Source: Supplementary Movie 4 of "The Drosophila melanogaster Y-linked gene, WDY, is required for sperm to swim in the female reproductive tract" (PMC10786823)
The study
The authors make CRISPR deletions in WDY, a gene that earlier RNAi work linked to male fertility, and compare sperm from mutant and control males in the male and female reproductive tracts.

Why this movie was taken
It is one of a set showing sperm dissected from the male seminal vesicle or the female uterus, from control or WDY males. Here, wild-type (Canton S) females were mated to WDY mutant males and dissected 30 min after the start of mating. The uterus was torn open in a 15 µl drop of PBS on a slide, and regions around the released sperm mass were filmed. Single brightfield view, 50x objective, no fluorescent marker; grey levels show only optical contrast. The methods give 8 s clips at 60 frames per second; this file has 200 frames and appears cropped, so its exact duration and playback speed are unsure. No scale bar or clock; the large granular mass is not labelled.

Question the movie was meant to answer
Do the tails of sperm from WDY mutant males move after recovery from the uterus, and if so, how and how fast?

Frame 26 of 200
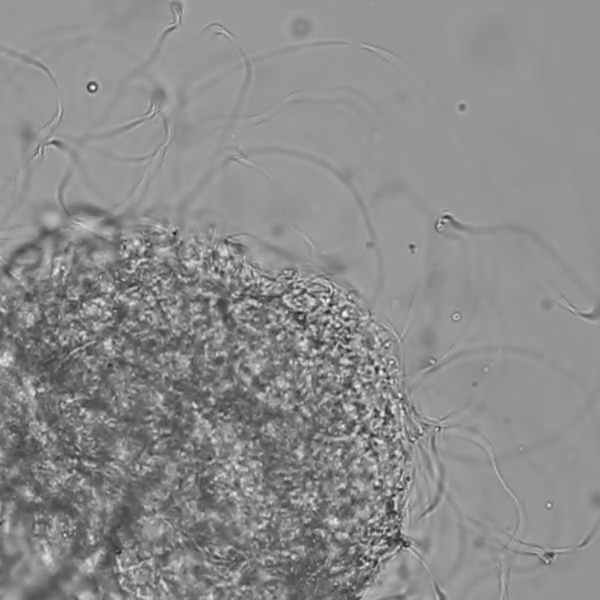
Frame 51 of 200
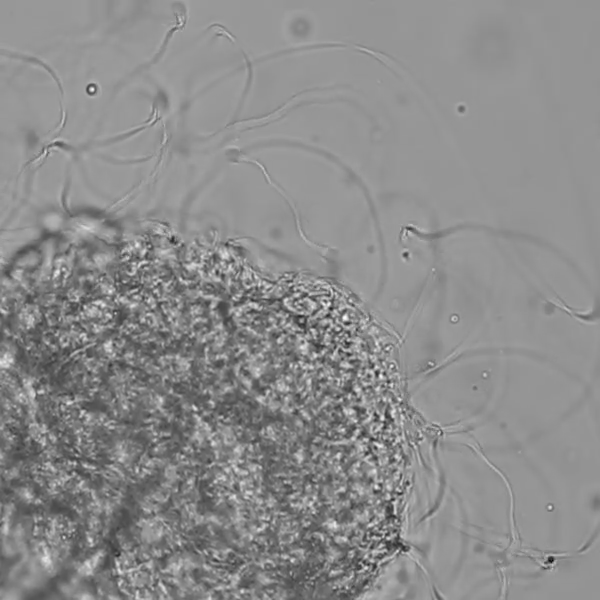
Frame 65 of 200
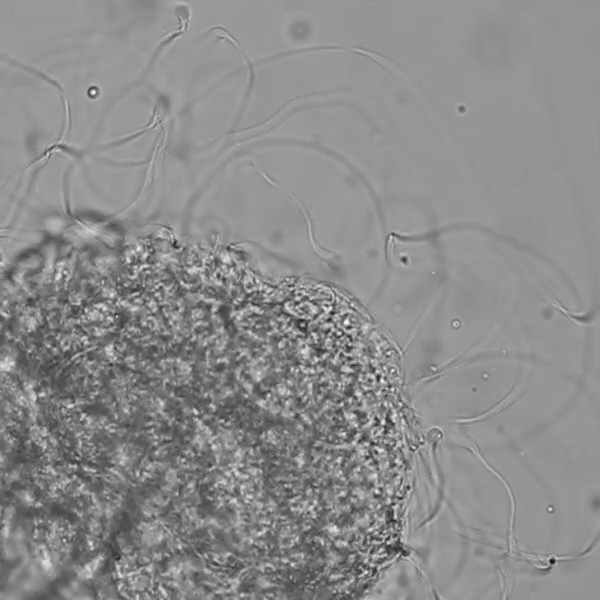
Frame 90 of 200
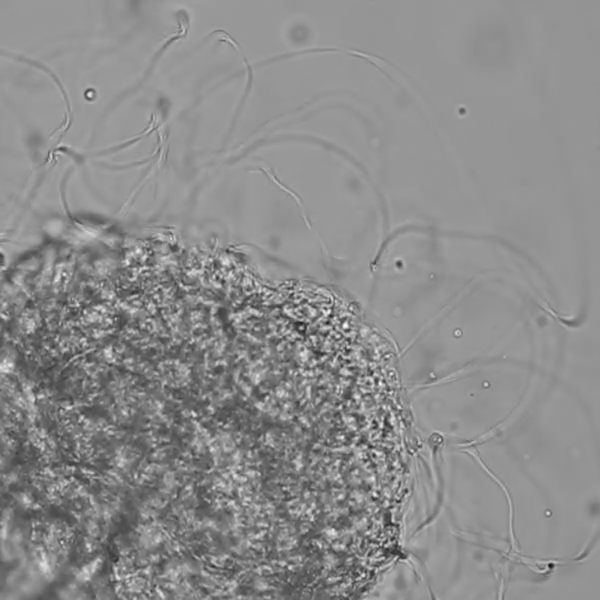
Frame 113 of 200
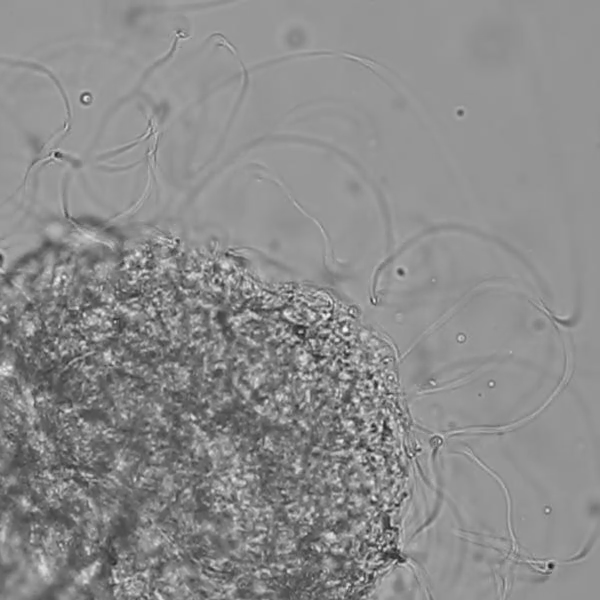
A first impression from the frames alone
One tail stretch fires isolated bends at uneven intervals while the fold at its far end keeps a steady rhythm. Four single bends travel away from the mass near frames 16-30, 65-80, 98-112 and 171-187, with the tail nearly still between them. The lower-right fold cycles about every 12 frames through these pauses. If both belong to one flagellum, a regular oscillator sits beside a stretch that only passes a bend occasionally, so bends may be generated but fail to propagate. That would separate initiation from propagation as the step affected by WDY. It is a guess: the fold could belong to a crossing tail, and controls may also pause.

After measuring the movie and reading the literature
Stop-start tail bends occur in controls too
One sperm tail from a WDY mutant male bends only four times at uneven intervals, but a tail from a control male does almost the same, and the steadily beating fold beside the mutant tail is probably a different tail crossing it.

Two tests decide this finding: does the slow stretch belong to the same tail as the steady fold, and do control tails pause as well? The first points against one shared tail, though it could not be completed below the crossing. The second came out against a WDY effect.

The timing is real. In one tail, four bends in 200 frames travel away from the mass, with near-stillness between them. Release times are 48, 32 and 74 frames apart. The fold cycles every 11.7-12.0 frames throughout.

The anatomy is not as described. At frames 170-184 the crossing tails separate enough to follow by eye. The strands that make the fold run on to the left, while the slow stretch crosses them and continues downward as a blurred band. In the one event clear enough to test, the strand leading to the fold did not follow the stretch (r no stronger than -0.30). The stretch itself tracked well only to just inside the crossing (r=0.92 at y=542), and tracking failed lower down, so its onward path is a visual judgement. Before about frame 130 the crossing is ambiguous. A strand beating every 7 frames lies below, and I could not decide whether it belongs to the slow tail.

In the control seminal vesicle movie, one out-of-focus tail also makes four isolated bends, near frames 32, 98, 142 and 180, seen along much of its visible length. The control uterus movie has a weaker candidate with two dips. These were read from kymographs because the automatic tracker jumped between tails. With one clip per condition I make no claim about how often pausing occurs in each genotype. But isolated bends do not require loss of WDY.

Why a tail pauses is untested. The travelling S-shape suggests activity in the tail and not a simple tug from the mass. Contact at the crossing may play a part; phase tests on four events gave conflicting answers.

The paper measured only the fastest, unentangled tails and states that every mass holds tails beating at a range of frequencies. Its Fig. 3 gives one frequency per tail. Pauses were not described in the passages read. Bend formation without propagation is known in Ciona sperm with calaxin inhibited, shown on single flagella. What remains here is small: some slow tails in these preparations, mutant or control, bend in a stop-start way. The clip does not separate initiation from propagation, and does not link either to WDY.

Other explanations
1) One flagellum with a steady oscillator at the fold and a stretch that seldom conducts: about 0.05. For: strands seem to merge in many frames. Against: checks.
2) One flagellum continuing into the downward segment at (505,580), which beats every 7 frames (8.5 Hz if 60 fps): about 0.1. For: the pale band leads towards it at frames 175-180. Against: several strands in different focus, continuity unresolved; tracking failed there.
3) Passive tugs by the mass or contact at the crossing: about 0.15. For: event times cluster in fold phase for some readouts (best R=0.95, p=0.008, uncorrected). Against: other readouts give R as low as 0.17, with 20 tests on 4 events; the shape is a travelling S-bend. Contact triggering not excluded.
4) Pauses specific to WDY: about 0.05. Against: control tail in a check. No rate comparison by genotype was possible (1 clip per condition).
5) Drift, focus or frame artefact: about 0.02; events are local and fast against slow drift.

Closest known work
PMC10786823 (source, opened): same clip; slow WDY beating and a range of frequencies; no timing within a tail. Nearest for this material.
PMC10061002 (opened by keyword): in Ciona sperm with calaxin inhibited at high calcium an initial bend forms but does not reach the tip. Nearest for the idea; shown on single demembranated flagella, whereas here it is not shown. 
PMC3098850 (opened): amo mutant Drosophila sperm do not raise beat frequency in the uterus; similar assay, frequency only. 
PMC12059139 (opened by keyword): dTSSK2 mutant Drosophila sperm, same kymograph method, fastest tails only. 
PMC4113993 (abstract only): flagella coupling through fluid in Volvox.
Left as new: only that slow tails in these clips can pause between bends, in one mutant and one control example.

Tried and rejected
Pixel-wise regression on fold rhythm and events scored near zero even on the visible fold and stretch, so it is not counted as a negative. Kurtosis and frequency maps could not separate pauses from tails entering a pixel. Phase-locking depended on the readout. Automated bend speed was unreliable. Tracking below y=542 failed. Automatic excursion lists in other movies jumped between lines (control uterus after frame 80-135, control seminal vesicle) and are not used as counts; the kymograph images are.

